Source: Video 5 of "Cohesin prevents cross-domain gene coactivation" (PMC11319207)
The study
The authors rapidly remove cohesin, a ring complex that organises chromosome folding, from mouse embryonic stem cells and use single-cell sequencing and imaging to study gene activity and nuclear organisation. The cohesin subunit RAD21 carries an auxin-inducible degron (and GFP), so adding auxin destroys it over hours.

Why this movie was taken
It follows Mediator, a transcription co-activator complex, in a live nucleus while RAD21 is being depleted. The Mediator subunit MED6 is tagged with HaloTag at its own gene (both alleles) and labelled with a fluorescent dye. Imaging is 3D Airyscan; what is shown is an Imaris surface rendering of segmented MED6 concentrations ("hubs"), not raw fluorescence. Colour is the volume of each object, from red (0.001 µm³) to yellow (0.500 µm³). RAD21 and DNA are not shown. Single panel; grey lines are the bounding box. Printed clock 0.0 to 6.0 h, 13 frames (probably 0.5 h apart; 0 h is presumably auxin addition). No length scale bar is visible.

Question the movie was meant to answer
Do the size, number or arrangement of MED6 hubs change during RAD21 depletion, and if so, how and when?

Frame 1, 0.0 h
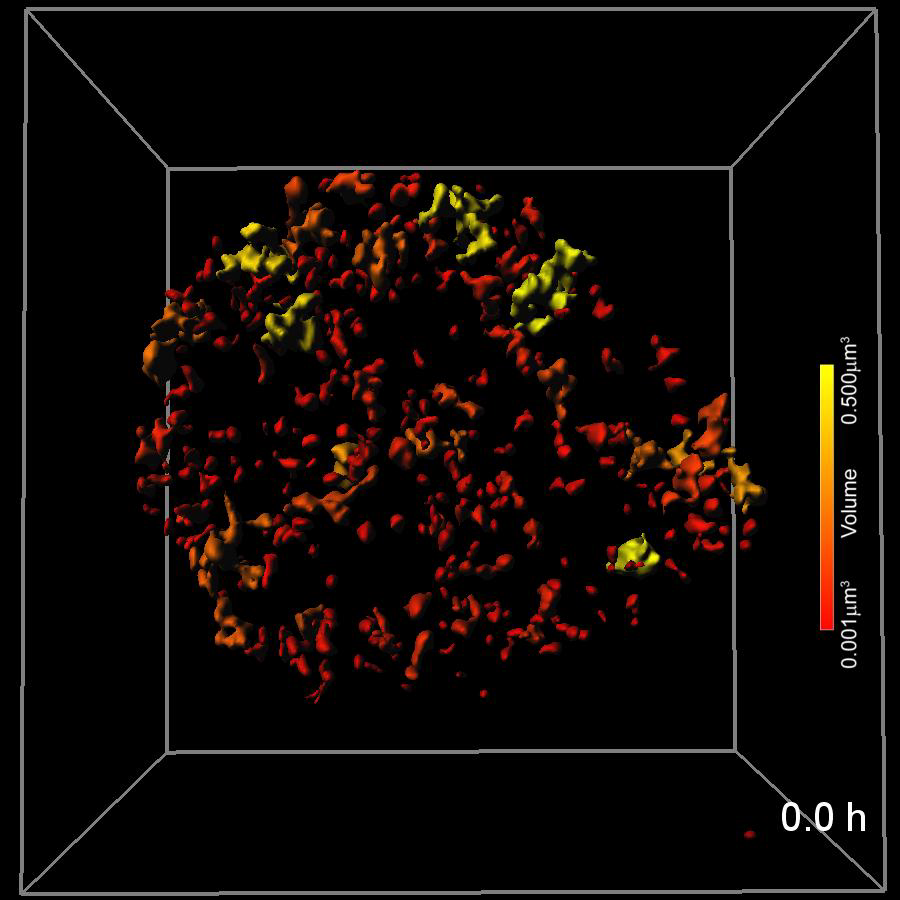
Mediator in this stem-cell nucleus is spread through many separate concentrations, the baseline before most cohesin is lost. Mediator is a large co-activator that relays signals from enhancer-bound transcription factors to RNA polymerase II. In stem cells it is known to gather with both in dynamic clusters, especially around strongly active genes. MED6, one of its core subunits, marks those sites here. Cohesin, with RAD21 closing its ring, extrudes chromatin into loops, bringing some enhancers and promoters together while also mixing and separating chromosome domains. Destroying RAD21 therefore asks whether loop extrusion helps set where Mediator gathers, or whether hubs form and persist without it.

At 0 h, presumably as auxin is added and RAD21 is still largely present, hundreds of small hubs are scattered through the nucleus. About five objects reach the top of the volume scale, with intermediate ones between. The largest are lobed and branched, mostly toward the nuclear margin, so they may be several neighbouring hubs joined by the segmentation threshold rather than single condensates. Hub-poor gaps inside the nucleus probably include nucleoli or compact heterochromatin, but without a DNA label this is a guess. One nucleus at one time point cannot yet show how much this pattern fluctuates normally.

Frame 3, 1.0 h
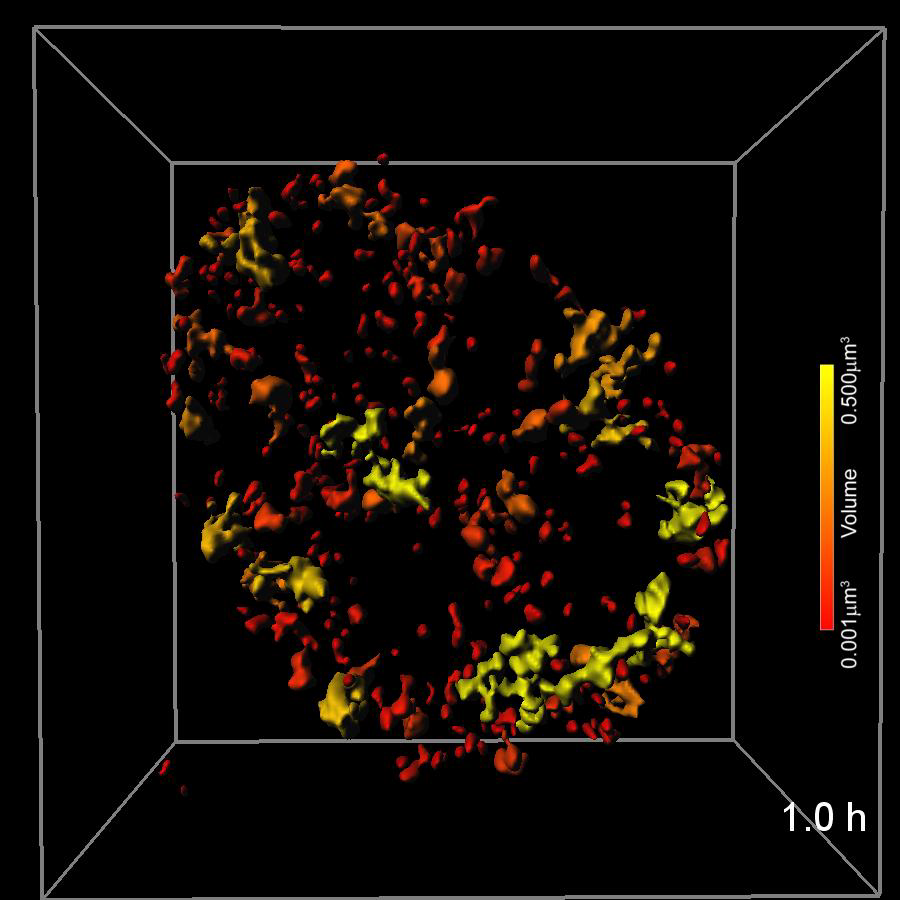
Mediator is now held in fewer, larger connected domains, with fewer small separate hubs. At 1 h a long branched network runs along one nuclear margin, other objects at or near the top of the volume scale lie inside and on the opposite side, and several more have reached upper-intermediate volumes. The shift comes mainly in the second half-hour: at 0.5 h only a few objects were that large.

If RAD21 is already falling, active regions freed from loop extrusion may be meeting more often and bridging their Mediator. In other cells, cohesin loss strengthens contacts among super-enhancers. That remains a guess, because RAD21 is unseen and hubs cannot be matched between time points: the nucleus also changes outline and probably turns, and individual hubs may dissolve and reform. A small rise in Mediator signal between neighbours, or in the segmentation's sensitivity, could also join them without real fusion, so later time points must show whether the change persists.

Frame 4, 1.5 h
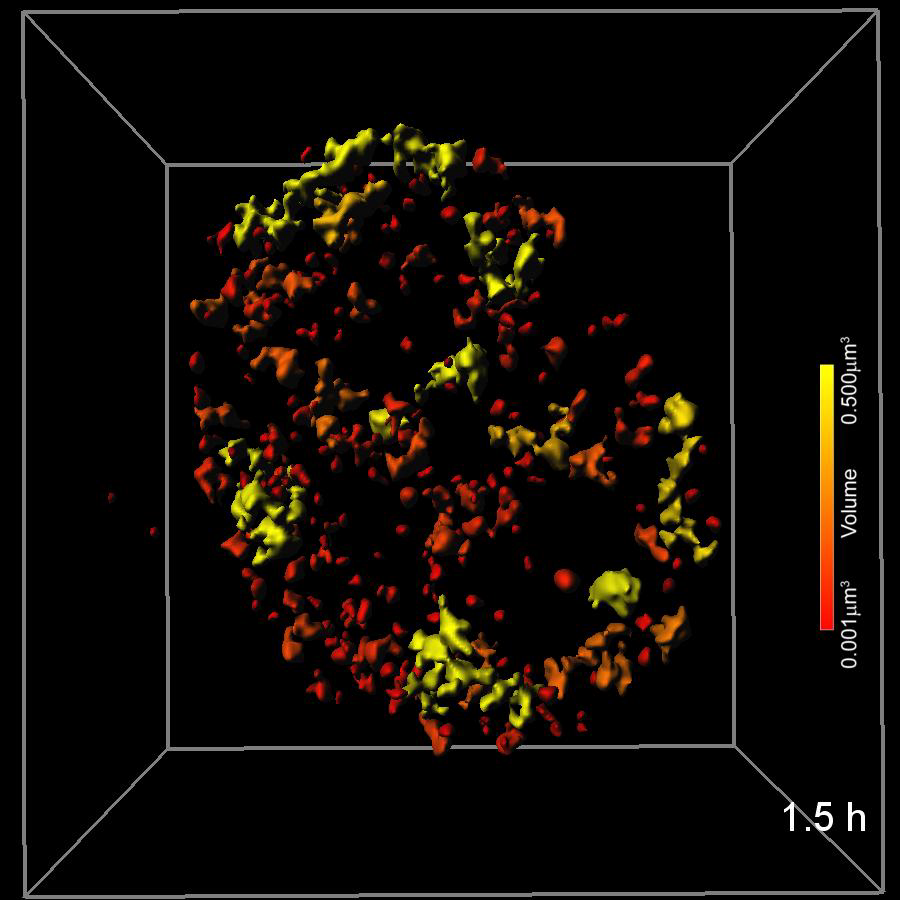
Mediator still sits in large connected domains, so the shift seen at 1 h has lasted a second time point and strengthened: top-volume objects now make up about a third of the hub area in view, against a quarter at 1 h. The nucleus has turned by about 20° as a whole while keeping much of its layout, so regions can be roughly compared. Allowing for that turn, a long branched domain lines the margin where mainly small and intermediate hubs lay before. On the opposite side the earlier network is shorter, with separate intermediate-volume pieces along part of its former course.

This suggests labile bridges between neighbouring active regions rather than a few condensates growing steadily. In other live stem-cell imaging, large Mediator clusters last minutes and small ones seconds, so half an hour allows wholesale exchange of molecules even where the broad layout survives. Weakening loop extrusion may let active chromatin meet more freely, but tilt or threshold-level joining could also contribute. The large hub-poor spaces remain, with hubs along their edges, as expected if nucleoli or compact chromatin exclude Mediator.

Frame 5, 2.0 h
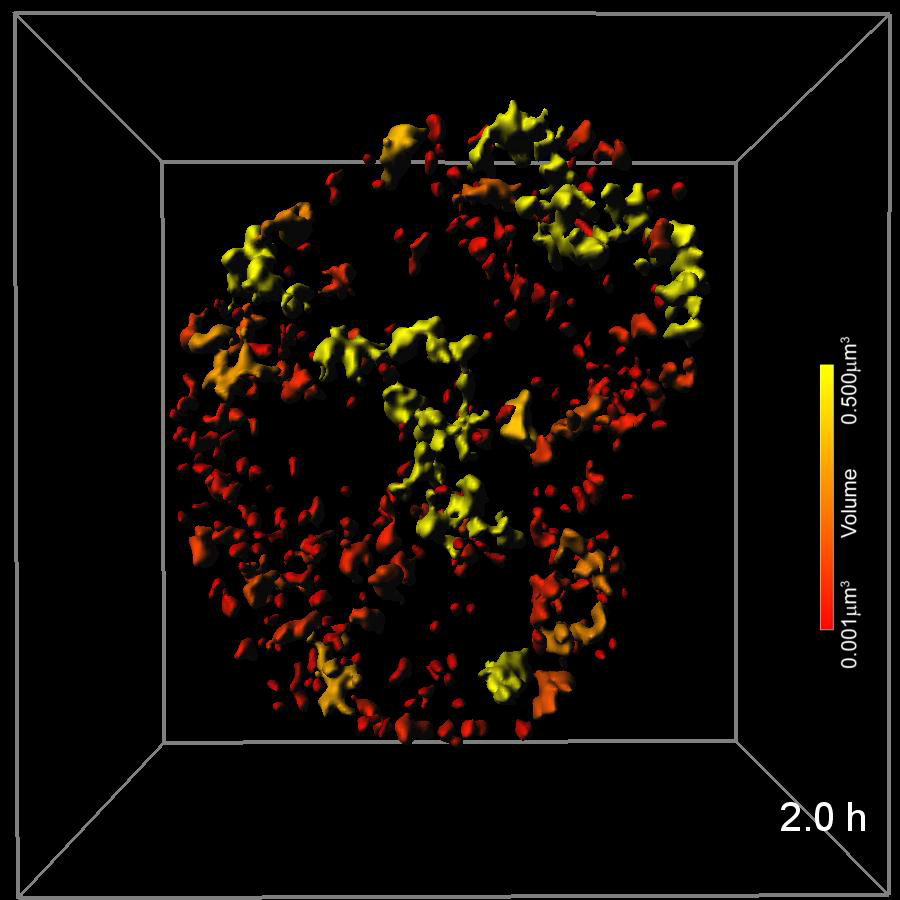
Mediator now forms a long branched domain through the nuclear interior, threading between hub-poor spaces where at 1.5 h one top-volume object lay among separate small and intermediate hubs. Rotation in the plane of view would not explain joining near the centre, so active regions there have probably become more closely bridged, although tilt or threshold-level joining could contribute.

The margin is less clear. The large marginal domains, the side pieces and one compact, isolated hub all seem displaced in the same rotational direction, so the nucleus has probably turned again, by roughly 50° and in the same sense as during the previous half-hour. Allowing for this, some margin regions that may correspond now have lower volumes, but several hubs end along one straight plane, probably a processing boundary that could split them.

Overall, Mediator shows redistribution more than continued growth: large domains persist alongside many small hubs, and their share of the hub area is no higher than at 1.5 h. Whether this reflects falling RAD21 or ordinary fluctuation remains open.

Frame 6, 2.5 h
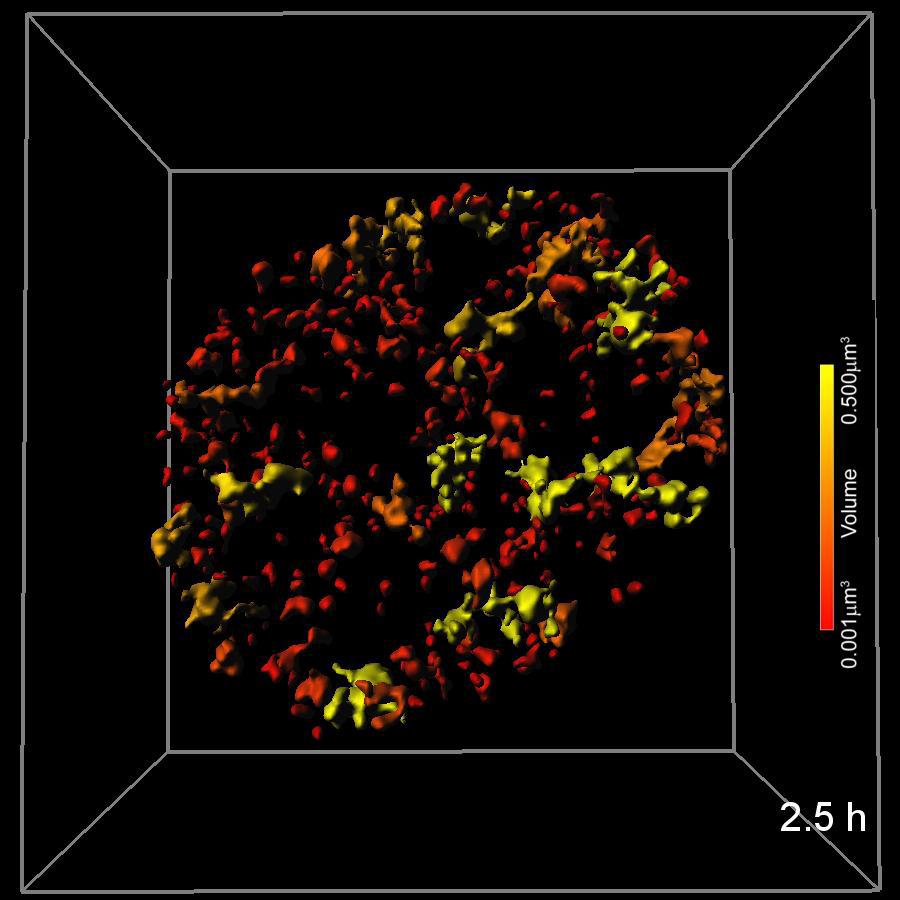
Mediator has not kept the continuous interior domain seen at 2.0 h. A smaller lattice-like domain now lies near the centre, separate from a branched one reaching toward a side margin, with lower-volume hubs between them. The bridging I inferred at 2.0 h was therefore not a stable consolidation. Weak Mediator links between neighbouring active regions have probably loosened, though a slight dip below threshold could split one object into several. The nucleus is also rounder in outline, so turning or deformation prevents matching individual domains.

Mediator as a whole has not dispersed: about five top-volume domains persist with many intermediate and small hubs, so the large class is being rearranged more than steadily enlarged. Several domains curve around one rounded hub-poor space, consistent with active chromatin bordering a nucleolus or compact chromatin. If RAD21 is substantially depleted by now, as expected, large Mediator assemblies do not need normal cohesin levels to persist, but this nucleus alone cannot separate depletion from ordinary fluctuation.

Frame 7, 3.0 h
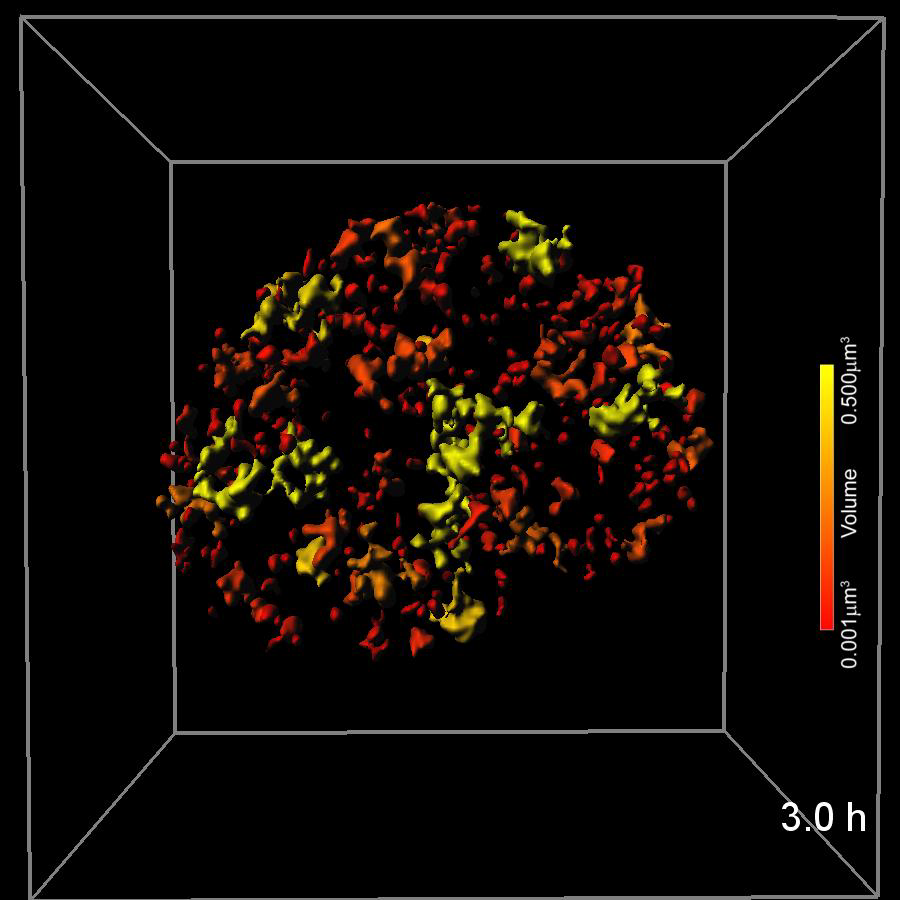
Mediator is again gathered into a large branched assembly through the nuclear interior. At 3.0 h top-volume domains run from the centre toward the near margin, with a narrow neck that may join two pieces. Other large domains lie along the margins, about six or seven in all against five before, but top-volume objects take only a slightly larger part of the hub area than at 2.5 h, so this is mainly a change of place.

The larger change is in the nucleus itself: it covers about a fifth less area in view, and the layout of hubs and hub-poor spaces at 2.5 h can no longer be recognised at any turn within the plane. It has probably tilted or contracted across the view. Small separate hubs are about a tenth fewer, but in this smaller area they are no sparser. Squeezing would crowd active regions and help their Mediator meet, while tilt could simply superimpose hubs in this view.

An interior assembly has therefore appeared, split and been followed by another within about an hour. This fits reversible bridging better than steady growth, but the new assembly need not contain the same regions. In other stem cells with degron-tagged RAD21, destruction is nearly complete by 3 h (PMC9729117), so large assemblies probably persist here with little cohesin; whether its loss favours this bridging remains a guess.

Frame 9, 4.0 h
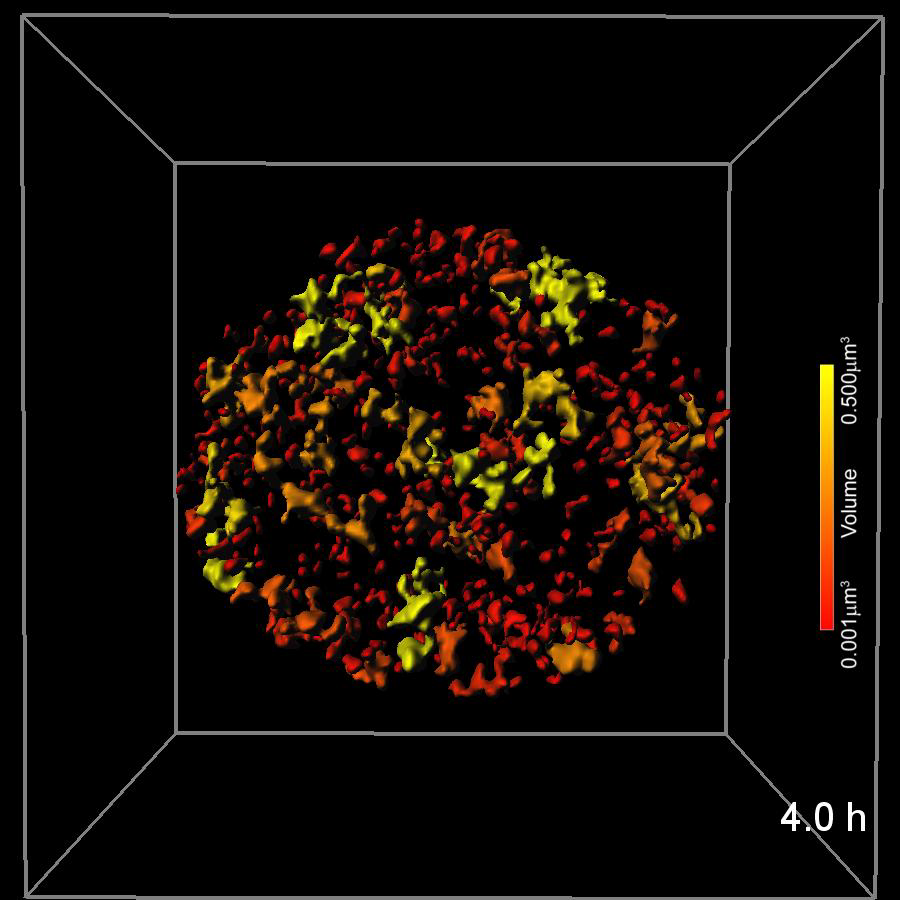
Mediator has loosened its large interior assembly and then gathered into different central domains, so the 3.0 h arrangement was also temporary. By 3.5 h the nuclear centre held mainly small and lower-intermediate hubs, while large domains persisted toward the margins; top-volume objects fell to about 18% of the hub area, their lowest since 0.5 h. At 4.0 h a top-volume branched domain lies near the centre again, alongside several upper-intermediate ones.

More Mediator-rich surface is also being detected overall. Between 3.5 and 4.0 h the hubs together cover about a fifth more area while the nucleus stays nearly the same size, and both small and upper-intermediate hubs become more numerous. Mediator may be concentrating at more sites, or the nucleus may be thickening along the viewing axis, or the segmentation may be picking up weaker signal.

The nucleus was only slightly fuller at 3.5 h, when the interior assembly broke up, so relief from squeezing is at best a partial explanation. Reversible links between active regions remain the better one, although threshold changes could still join or split hubs. So far Mediator keeps hubs across the whole size range, with no progressive coalescence or dispersal as RAD21 presumably stays low.

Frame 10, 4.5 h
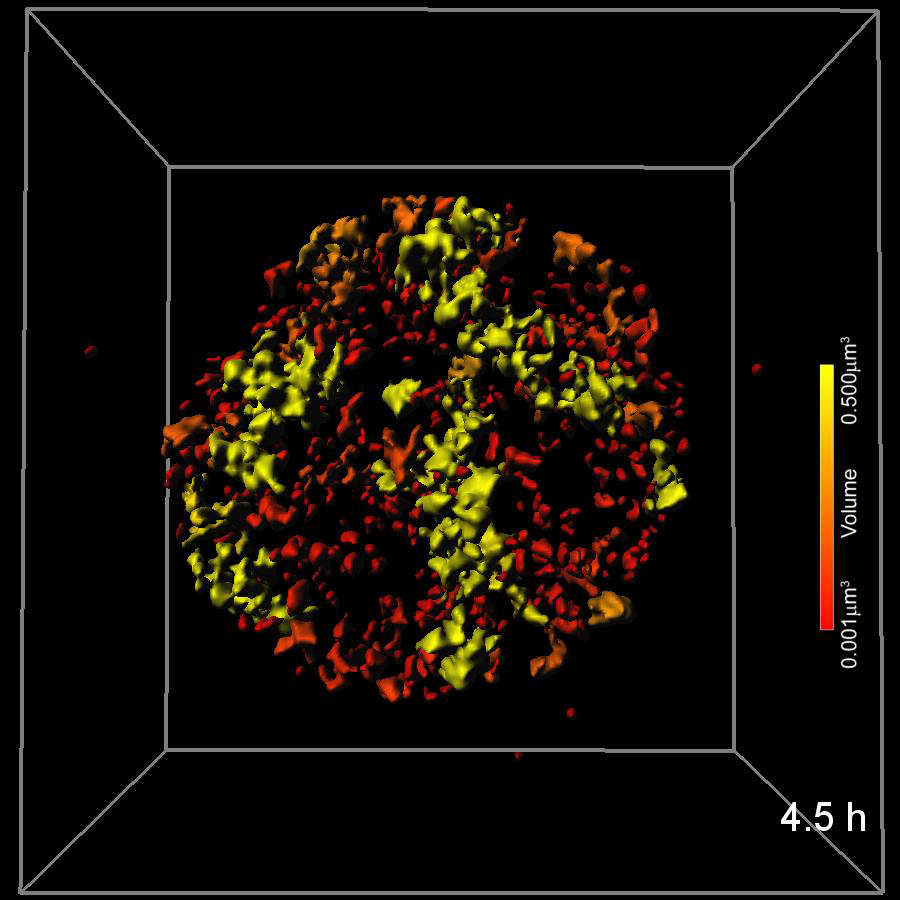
Mediator now gathers into the most extensive connected domains so far: top-volume objects rise from about a fifth to over two fifths of the hub area, the largest jump yet. A chain of them runs through the nuclear interior almost from margin to margin, with an arm branching to one side and more large domains lining the opposite margin. The nucleus has turned by about 20°, in the opposite sense to its early turns, but keeps its layout, so much of the chain occupies regions that held separate large, intermediate and small hubs at 4.0 h. Few upper-intermediate hubs now remain, as expected if neighbours joined, while many small ones stay separate. The nucleus is round rather than indented, so visible squeezing does not explain the joining.

With RAD21 probably low, active regions may be freer to associate, their Mediator bridging along corridors between the rounded hub-poor spaces. However, the hubs together also cover nearly a tenth more area in a nucleus of unchanged size, so joining alone is not the whole change: more Mediator may have gathered, or more sensitive segmentation may have linked hubs through weak signal. A few tiny objects outside the nucleus, probably dye debris or background, are a poor guide, because similar ones were present up to 1.5 h when hub coverage was low. Whether the joining persists will be informative.

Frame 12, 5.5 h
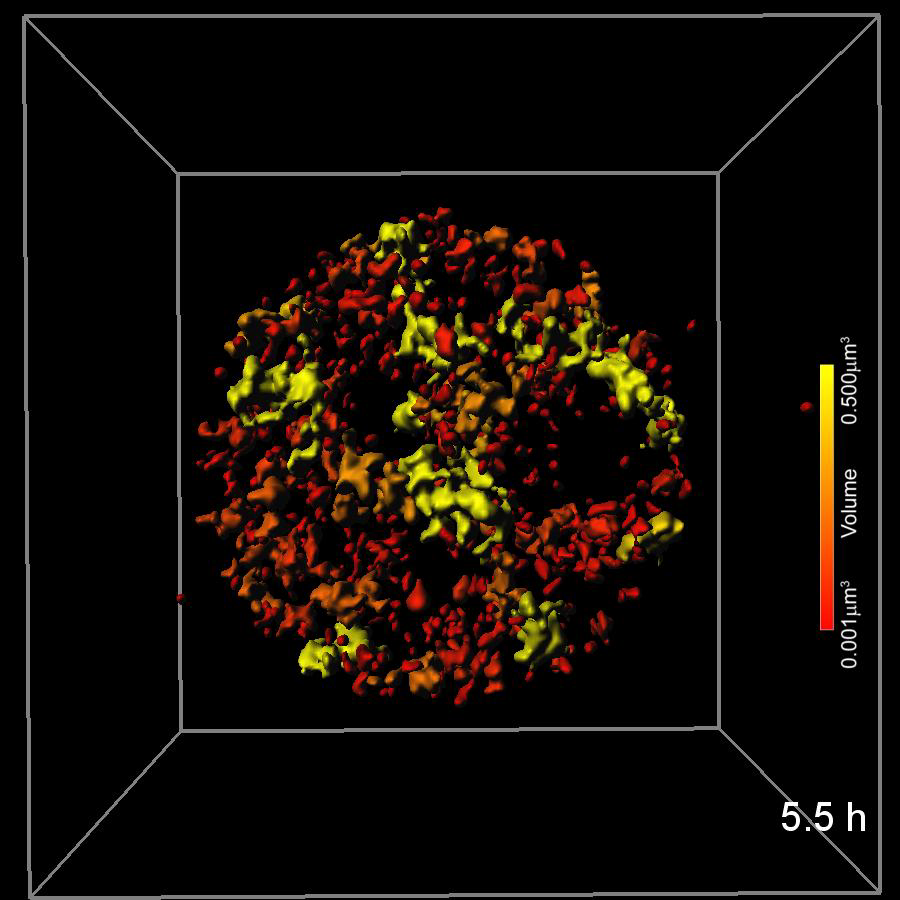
Mediator kept an extensive interior assembly for another half-hour, but not the same one, then let it break up. At 5.0 h a continuous top-volume domain arched around one rounded hub-poor space, while the long chain's far half had separated and the large domains along one side margin had dropped to intermediate volumes. By 5.5 h the corridor between that space and a larger neighbour holds separate top-volume pieces with an intermediate one between them. Top-volume objects fall from 44% of the hub area at 4.5 h to 38% and then 29%, yet from 5.0 to 5.5 h the total hub area is unchanged. The material has not vanished; narrow links have probably fallen below threshold, so each piece now counts as a smaller object.

The nucleus turned by about 15° up to 5.0 h and hardly at all afterwards, so rotation in the plane of view does not explain the break-up. Meanwhile, Mediator domains along the far edge of the larger space look more continuous, and a few specks remain outside the nucleus. A uniform loss of sensitivity would therefore not easily explain the change.

The coalescence at 4.5 h was not sustained. Once turning is allowed for, the overall layout of hubs and spaces can still be recognised from 4.0 h, so Mediator's corridors between presumed nucleoli or compact chromatin seem steadier than its links, which fluctuate with RAD21 presumably low. Without an untreated nucleus followed alongside, the movie cannot say whether depletion alters that fluctuation.

